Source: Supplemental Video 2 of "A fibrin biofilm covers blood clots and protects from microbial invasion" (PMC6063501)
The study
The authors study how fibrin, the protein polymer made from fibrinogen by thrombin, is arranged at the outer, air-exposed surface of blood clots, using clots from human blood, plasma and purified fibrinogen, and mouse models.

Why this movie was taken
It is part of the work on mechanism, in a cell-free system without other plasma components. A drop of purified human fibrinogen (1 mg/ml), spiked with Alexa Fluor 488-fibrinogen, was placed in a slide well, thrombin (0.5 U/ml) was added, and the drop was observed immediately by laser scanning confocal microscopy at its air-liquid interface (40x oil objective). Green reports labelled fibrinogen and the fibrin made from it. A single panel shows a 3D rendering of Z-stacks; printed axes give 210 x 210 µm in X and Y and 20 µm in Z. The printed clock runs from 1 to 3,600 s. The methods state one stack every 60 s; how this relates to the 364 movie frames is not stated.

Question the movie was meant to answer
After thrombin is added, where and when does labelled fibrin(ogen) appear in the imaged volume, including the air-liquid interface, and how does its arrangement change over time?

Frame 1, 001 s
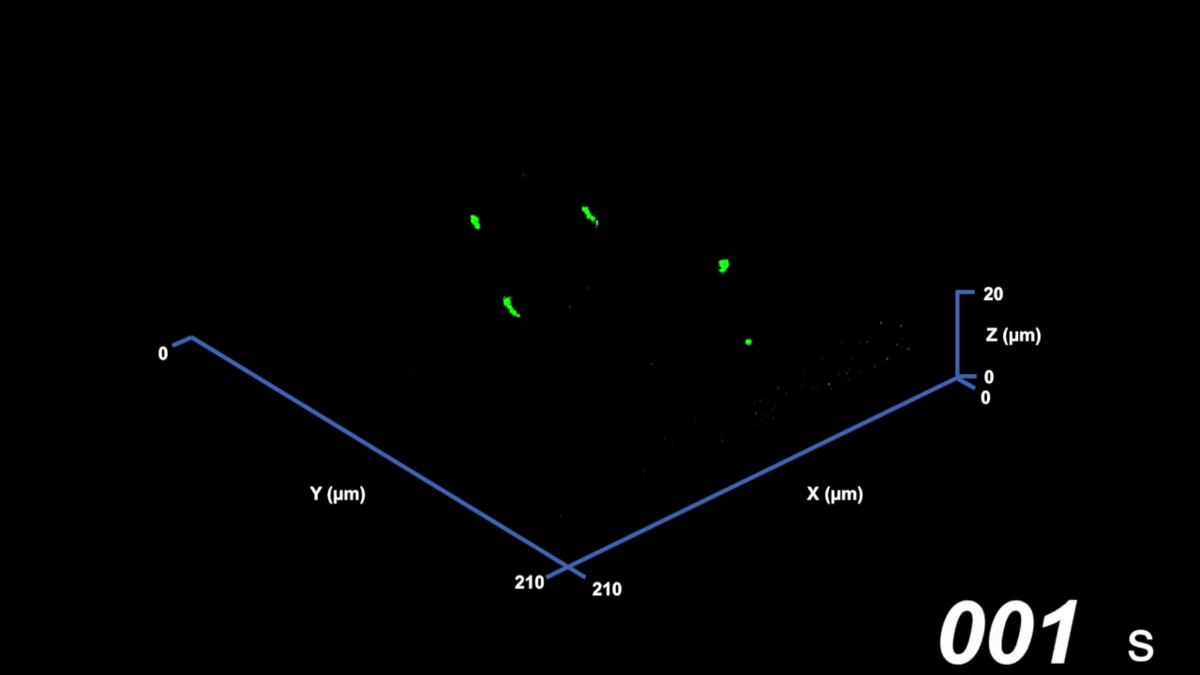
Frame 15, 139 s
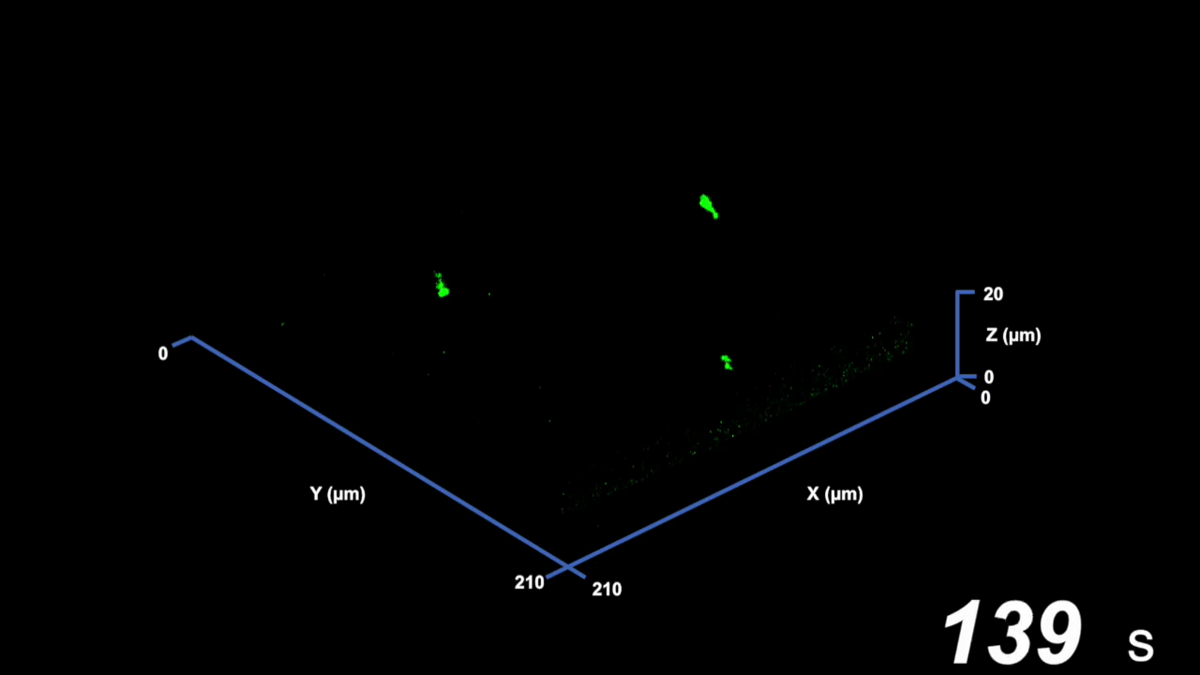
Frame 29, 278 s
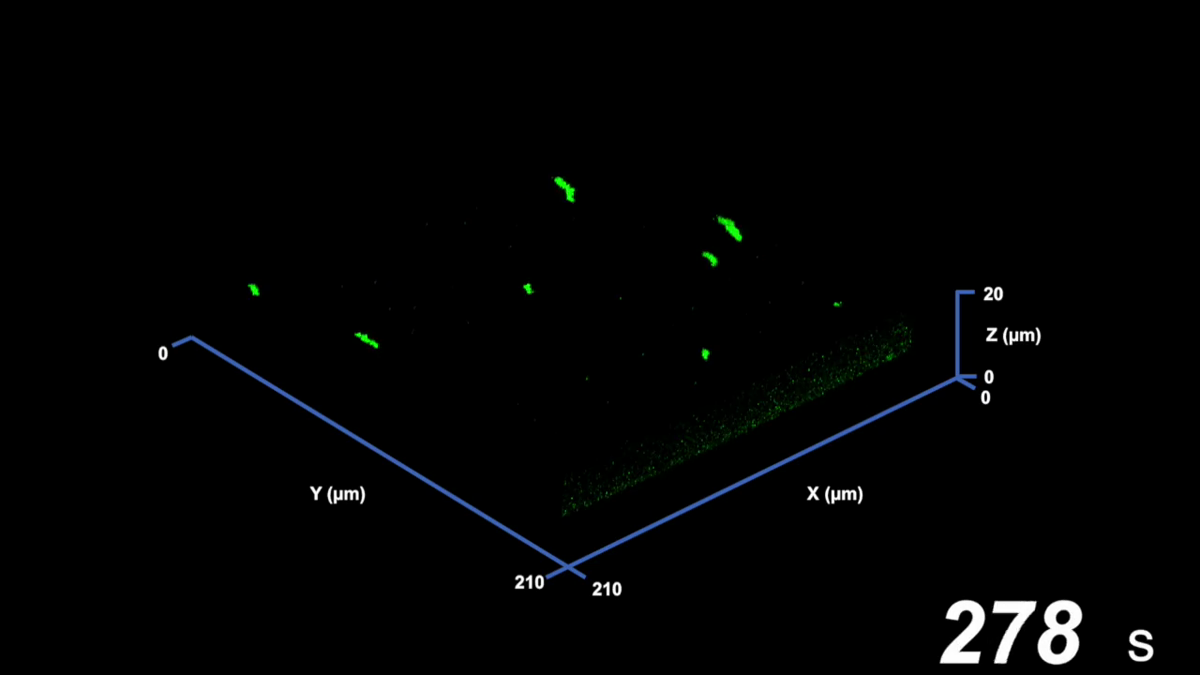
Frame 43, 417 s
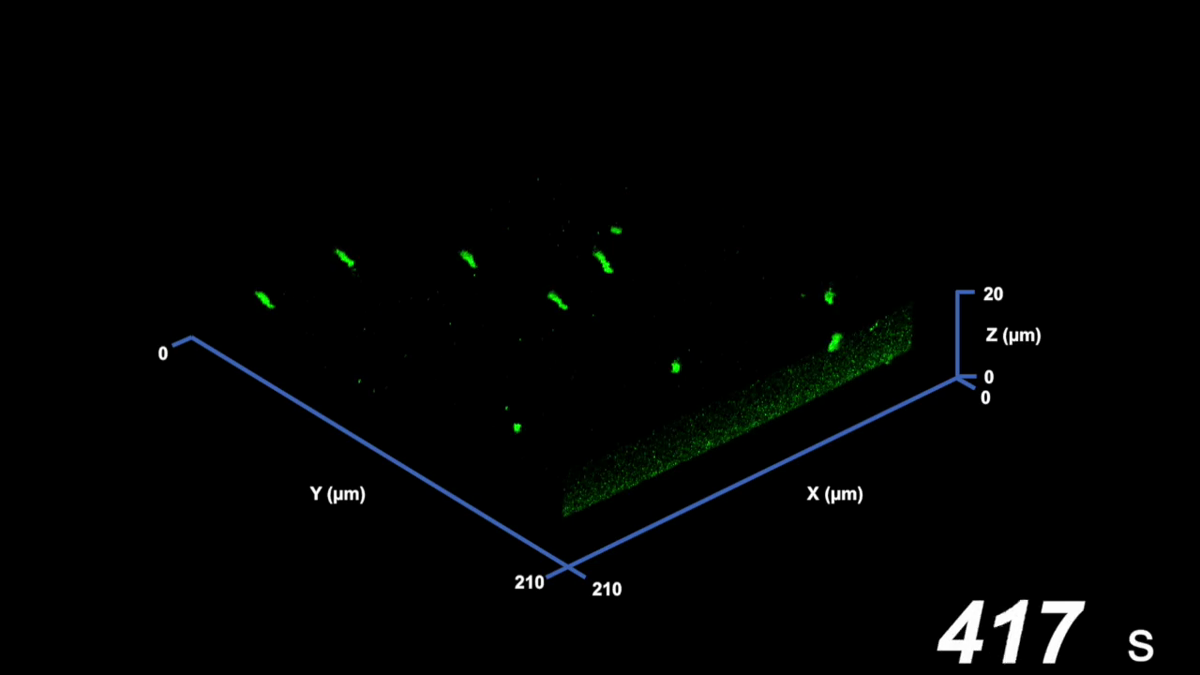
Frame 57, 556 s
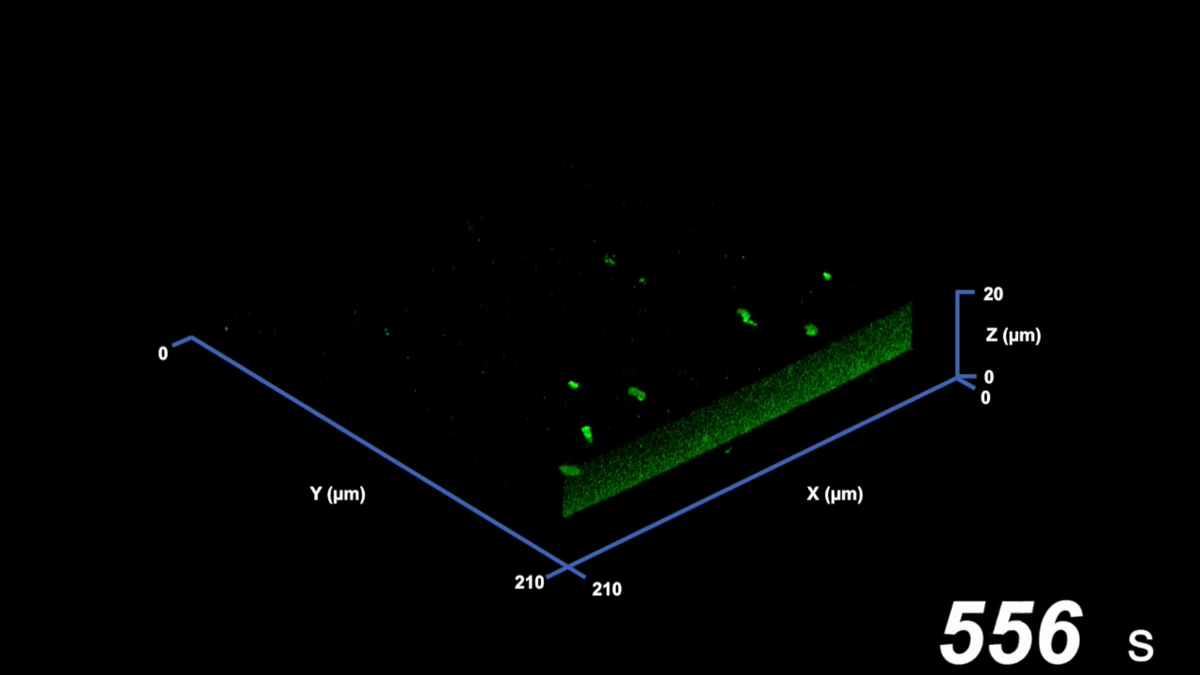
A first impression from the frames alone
Bulk gelation is unexpectedly late for this thrombin dose. Frames show large aggregates still shifting by about 15-35 µm per stack at about 1,607-1,676 s and keeping their arrangement only from about 2,221 s. From established knowledge, 0.5 U/ml thrombin with 1 mg/ml fibrinogen usually gels within minutes. Inference: flow may break early links, thrombin may be unevenly mixed, or the growing surface fibrin may bind thrombin and take up precursor, leaving the liquid short of both. The last idea would make the sheet delay the gel behind it.

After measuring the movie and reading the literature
Slow clotting in the drop, cause unproven
In one filmed drop the liquid behind the surface film stayed fluid for about half an hour, and companion movies and the dosing method favour weak or unmixed thrombin over a delay caused by the film, although neither cause was tested directly.

Cause first: no experiment in the paper varies dose, mixing or air while timing the gel, so any cause here is inferred. What can be tested is whether the liquid stayed fluid, and whether the companion movies fit a film-imposed delay.

When fibrinogen gels, anything suspended in it stops moving. I reduced the movie to one image per stack. Up to 1,766 s, 1 of 135 bright aggregates kept its place to the next stack; after 2,113 s, 567 of 692 did. Fine texture goes from uncorrelated at 1,875 s to retained at 2,083-2,221 s. The observation holds for this one drop. Before arrest the best shift points the same way in 18 of 18 steps, but its peak is barely above a null, so direction is credible and the exact 15-35 µm is not. Absolute time is soft: the clock spans different stack numbers in different movies, and three still labels disagree with it. Stack count still gives about 30 min.

The premise that this is slow is sound. Mixed fibrinogen at 1 mg/ml with 0.1 U/ml thrombin has a 140 s lag at 37 °C.

Fibrinogen alone never arrests. Plasma with thrombin is also late, 1,617-1,835 s. Plasma with tissue factor, in the same open drop and with a sheet visible by 288 s, arrests at 566-635 s. A sheet is thus not sufficient for the delay, though initiator and medium differ. Depth order does not show consistent local depletion: in three movies the near zone is last once (by two stacks, in the movie in question), the far zone last once, and all together once. Against me, plasma clots with little fibrinogen have a complete film and a patchy interior, as competition for precursor would give.

Methods offer a plainer cause. In these time series 2 µl '0.5 U/ml' thrombin went into a 27 µl drop already in the well, with no mixing described. If that is the added strength, the final dose is 0.034 U/ml; but 0.5 is called final elsewhere. I put low or unmixed thrombin at about 65%, the film as a drain at about 10%, or 8% for the whole-drop version.

The paper shows the late network and argues that slow clotting allows more film. It does not discuss why clotting is this slow. Nothing new in mechanism is left; the useful point is that film-before-network timing rests on an uncertain dose and clock.

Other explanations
1. Sheet drains thrombin or precursor: about 10%. For: sheet precedes gel in Movies 2, 1 and 3; thrombin binding to fibrin is established; Supplemental Fig 3E shows a complete surface film on plasma clots at 0.05 and 0.5 mg/ml with only patches of gel inside, which fits competition for precursor (or simply too little fibrinogen); in Movie 2 the near-sheet zone passes 0.5 correlation last (2,291 s against 2,152 s far), a difference of two stacks. Against: Movie 3; and in Movie 1 near and middle zones fix together (1,617 s) and the far zone last (1,914 s). In raw fibre signal, Movie 1 middle is level with or slightly ahead of near at 1,537-1,617 s, so fibres do not start only at the sheet. Depth order over 3 movies: near last 1 (two stacks), far last 1, together 1: no consistent local depletion, and a whole-drop drain is untested.

2. Flow breaks early links: about 15% as main cause. For: movement slows as texture fixes. Against: gelation would slow it equally; speed averages under 1 µm/s if not aliased; Movie 3 gels despite moving aggregates.

3. Clock or display artefact as the whole delay: about 5%. Labels disagree by hundreds of seconds and thin fibres may be below display threshold, but 1 of 135 stationary aggregates does not depend on seeing fibres, and stack count still gives about 30 min. Low-activity thrombin or buffer as the sole cause (about 5%) cannot be separated from the favoured account.

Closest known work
PMC6063501 (source, opened): same drops; late network shown, lower thrombin said to lengthen clotting; size of the delay not discussed.
PMC10886591 (opened): nearest outside paper. Turbidity lag 140 s at 1 mg/ml fibrinogen and 0.1 U/ml, 37 °C; 105, 75, 30 s at 0.1, 0.25, 0.5 U/ml in its thrombin series. Same proteins, mixed wells, no drop, air surface study or flow. It supports the premise that the nominal dose should gel in minutes.
PMC9477365 (opened in passages): model of thrombin binding to fibrin; cites 3-8 min clot times at 1 nM thrombin; sequestration mostly late, recycling early. No air surface.
PMC10503960 (abstract only).
Left as new: only a measured arrest time for one drop, plus the clock and label mismatch; no new mechanism.

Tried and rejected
Loose-mask correlation gave false persistence near sheets (Movies 1 and 6); replaced by zone masks with a null. First zone geometry left empty bins; redone.
Automatic sheet timing was unreliable: it landed on edges and gave conflicting times (Movie 3, 278 s in a check and 486 s), so only what is visible is used for Movie 3, and for Movie 2 the a check value (about 36% of final by 655 s).
Drift peak height failed its null; only direction kept.
My first reading that plasma fibres fix first beside the film was withdrawn: near and middle fix together. Normalised Movie 1 onset times in a check are not used, because the near zone dims late under the display cap; raw values are used.
The middle-zone early arrest in Movie 7 (1,341 s) comes partly from one attached clump. The dip at 2,737 s in Movie 2 lasts one step and goes with a 3 px shift.

